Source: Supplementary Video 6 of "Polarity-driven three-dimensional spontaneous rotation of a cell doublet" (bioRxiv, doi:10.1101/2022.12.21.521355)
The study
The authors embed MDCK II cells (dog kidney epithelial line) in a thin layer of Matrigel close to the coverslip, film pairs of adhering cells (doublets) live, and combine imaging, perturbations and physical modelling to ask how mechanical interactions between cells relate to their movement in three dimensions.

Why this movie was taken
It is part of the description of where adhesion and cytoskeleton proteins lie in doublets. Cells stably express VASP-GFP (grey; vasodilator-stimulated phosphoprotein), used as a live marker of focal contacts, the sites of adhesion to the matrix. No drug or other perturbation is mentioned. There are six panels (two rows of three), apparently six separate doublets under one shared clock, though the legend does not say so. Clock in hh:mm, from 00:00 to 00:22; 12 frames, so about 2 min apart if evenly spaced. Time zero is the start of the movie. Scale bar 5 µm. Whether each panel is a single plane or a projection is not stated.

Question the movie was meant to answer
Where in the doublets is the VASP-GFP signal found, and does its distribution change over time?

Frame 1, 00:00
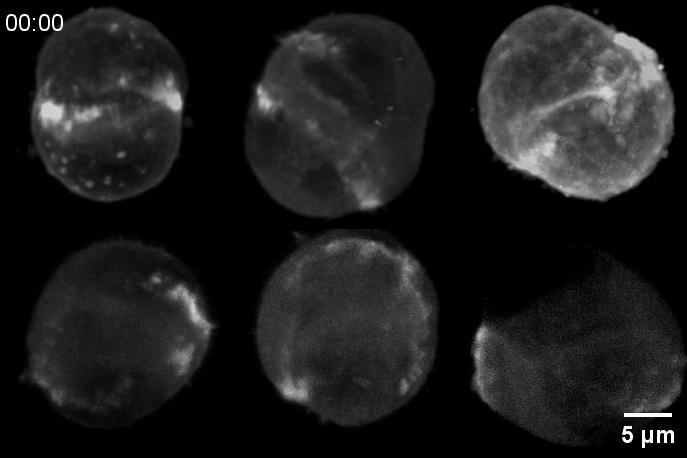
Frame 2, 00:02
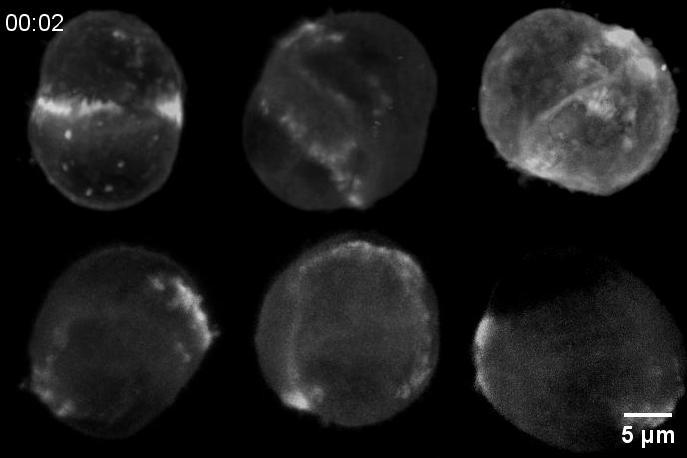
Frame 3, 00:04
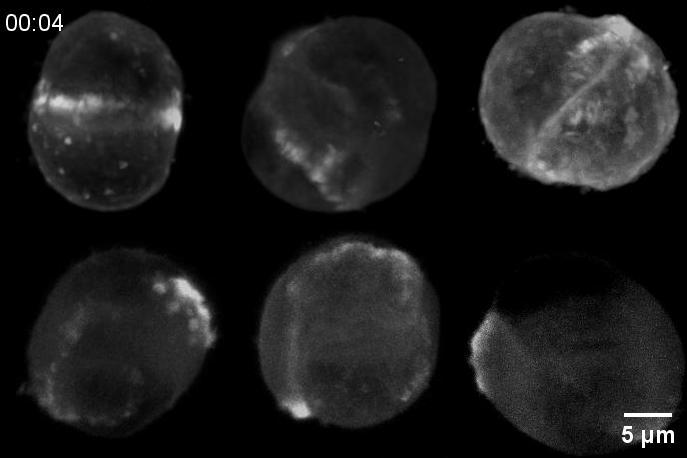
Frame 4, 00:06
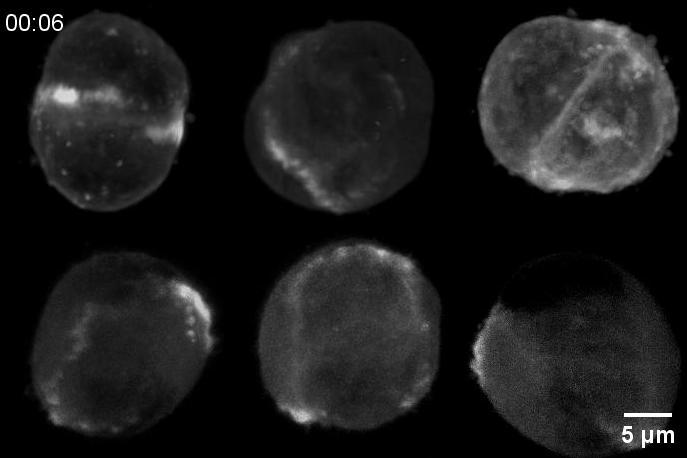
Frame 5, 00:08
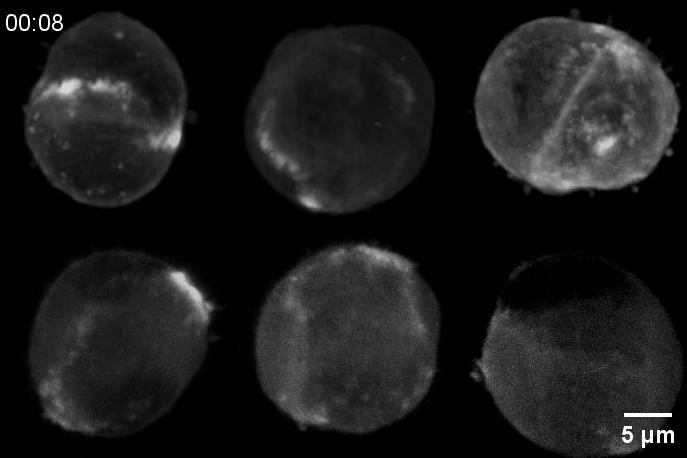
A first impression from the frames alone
Toothed VASP front advances over the partner's area like a lamella sliding along the neighbour. Seen: the band begins near the middle of the pair and ends close to the far pole, roughly 6 µm nearer it in 22 min (about 0.3 µm per min by eye). The punctate cell behind it occupies more of the visible area while its partner shrinks to a dim cap. The teeth point roughly along the direction of advance. The opposite patch moves the other way and weakens. Inference: this could be a crawling edge of one cell that inserts between its partner and the matrix, with contacts built along the front; in epithelial sheets, protrusions beneath neighbours are known. It would make the interface strongly tilted and offer a direct traction site for turning. Roll of the pair about an axis near the image plane would look similar.

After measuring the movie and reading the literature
Moving adhesion band passes over still spots
In one turning pair of kidney cells, the bright adhesion band at their shared edge moves about 5 micrometres in 22 minutes, mostly because the contact between the cells turns and tilts, while small adhesion-marker spots behind it stay almost still; whether one cell slides a thin sheet over the other could not be tested.

What could not be tested comes first: there is no z information, no second cell label and no matrix marker, so overlap of one cell on the other is neither shown nor excluded.

The observation is real in this doublet. The toothed VASP band moves 4.5-5.9 µm in 22 min, 0.21-0.27 µm/min in the image and about 0.3 relative to the pair, while the opposite patch moves 6.0 µm the other way. Both fade.

Most of the shift has a plain cause. With spots filtered out, the line across the pair opens into a ring. In frames 8-12 its far side descends at about the speed the toothed side rises. The line joining the two patches turns at about 146 deg/h, in keeping with the paper's 180 deg/h, and the outline shortens. A disc-shaped contact that turns and tilts would do this. The source's Fig. 1d shows the same line-to-ring change with E-cadherin and meshes, and a second VASP panel, 1 of 5 others, shows a similar travelling band. The punctate cell therefore gains visible area largely by turning.

A rigid roll is incomplete here. Of 20 spot tracks behind the band, 14 are nearly still, 1 goes with the band and 4 go the opposite way. Five last 9-12 frames and shift 0.4-0.8 µm, where in-plane turning predicts 2.2-6.3 µm. Scrambled spots gave 0.07 such long tracks on average, never five in 300 trials. A fixed spot field matches later frames better than the turning or tilting spheres tried, though the margin over one tilt is small at the shortest lag.

Evidence against a general rule must be said. Still spots were not repeated in the five other panels. In top-right the signal fits turning better than staying (0.41 vs 0.25), with the contact line included; three panels are uninformative. The source's Fig. 2 argues that the pair's shape turns like a solid.

Seen, then: a rim that passes still spots in 1 of 6 doublets. Inferred: that those spots are matrix contacts and that crawling moves the rim. The reader's traction idea gains some support; the sliding-lamella idea gains none beyond plausibility, from the paper's mention of protrusions and the mesh lobe.

The paper already reports focal contacts near the contact boundary and a turning VASP patch. I found no spot or front measurement in the passages and figures read. Leading edges overlapping neighbours are known in follicle epithelium and MDCK sheets. This is a modest new case of a known kind.

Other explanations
1. Thin lamella wedged between partner and matrix (first reader). For: toothed VASP edge leads in the direction of turning; band lies near the outline notch but not exactly on it; the paper mentions protrusions beyond the interface and shows paxillin/F-actin at the edge; meshes in Fig. 1d show a lobe of one cell lying over the other. Against: the opening ring explains the advance without any sliding; no free edge ahead of the rim resolved; no 3D. About 35% that a short overlap exists at the rim (compatible with the main explanation); under 10% that it is the main cause of the shift.
2. Rigid rolling with every spot on the surface. For: 4 of 20 tracks move opposite; top-right panel turns as a whole. Against, in this doublet: 14 of 20 tracks nearly still, five long ones against 0.07 expected by chance, fixed field best. About 12%.
3. Spots are matrix debris or vesicles, and say nothing about crawling. For: no second marker; two fixed specks in the top-middle panel. Against: many spots here appear and vanish and lie within the cell outline. About 20%.
4. Drift, focus or display artefact. Against: the two patches move oppositely. Under 3%.

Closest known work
Nearest: source preprint 10.1101/2022.12.21.521355 (opened): same movie, focal contacts at the interface boundary, rotation, possible protrusions. Left as new: the tracking of the rim against still spots, in one doublet.
PMC9576270 (passages opened): rotating Drosophila follicle epithelium, leading-edge lamellipodia overlap the neighbour ahead. Same idea as the reader's; differs in tissue, and overlap is resolved there.
PMC8784505 (passages opened): MDCK cryptic lamellipodia beneath the cell in front, overlap measured with two colours; flat sheet, not a doublet in gel.
PMC12714399 (passages opened): rotating epithelial cysts, matrix deformation and vinculin; no adhesion movement relative to a turning contact in the passages read.
PMC9803321 (title and abstract opening only): the simulation framework.
Established knowledge: focal contacts stay fixed to the substrate while a crawling cell passes over them.

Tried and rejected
Coarse template flow was noisy and mixed surfaces. Notch finder failed in frames 1-4 (clock mask) and is unreliable after frame 8. First band tracker hit its window edge at y=75 from frame 8; replaced. Far-rim search hits its lower limit in some columns before frame 8. Several short spot tracks contain implausible jumps. In-plane-only prediction separates fixed from turned clearly for the five long tracks except the most central (fixed residual 0.8 vs 1.5 µm), and one short track (frames 7-12) fits neither (1.5 vs 2.6). The sphere test tried only ±4 degree tilt and one turning sense per frame step, so it is not a full fit. The other-panel test includes the contact line and cannot separate spots.

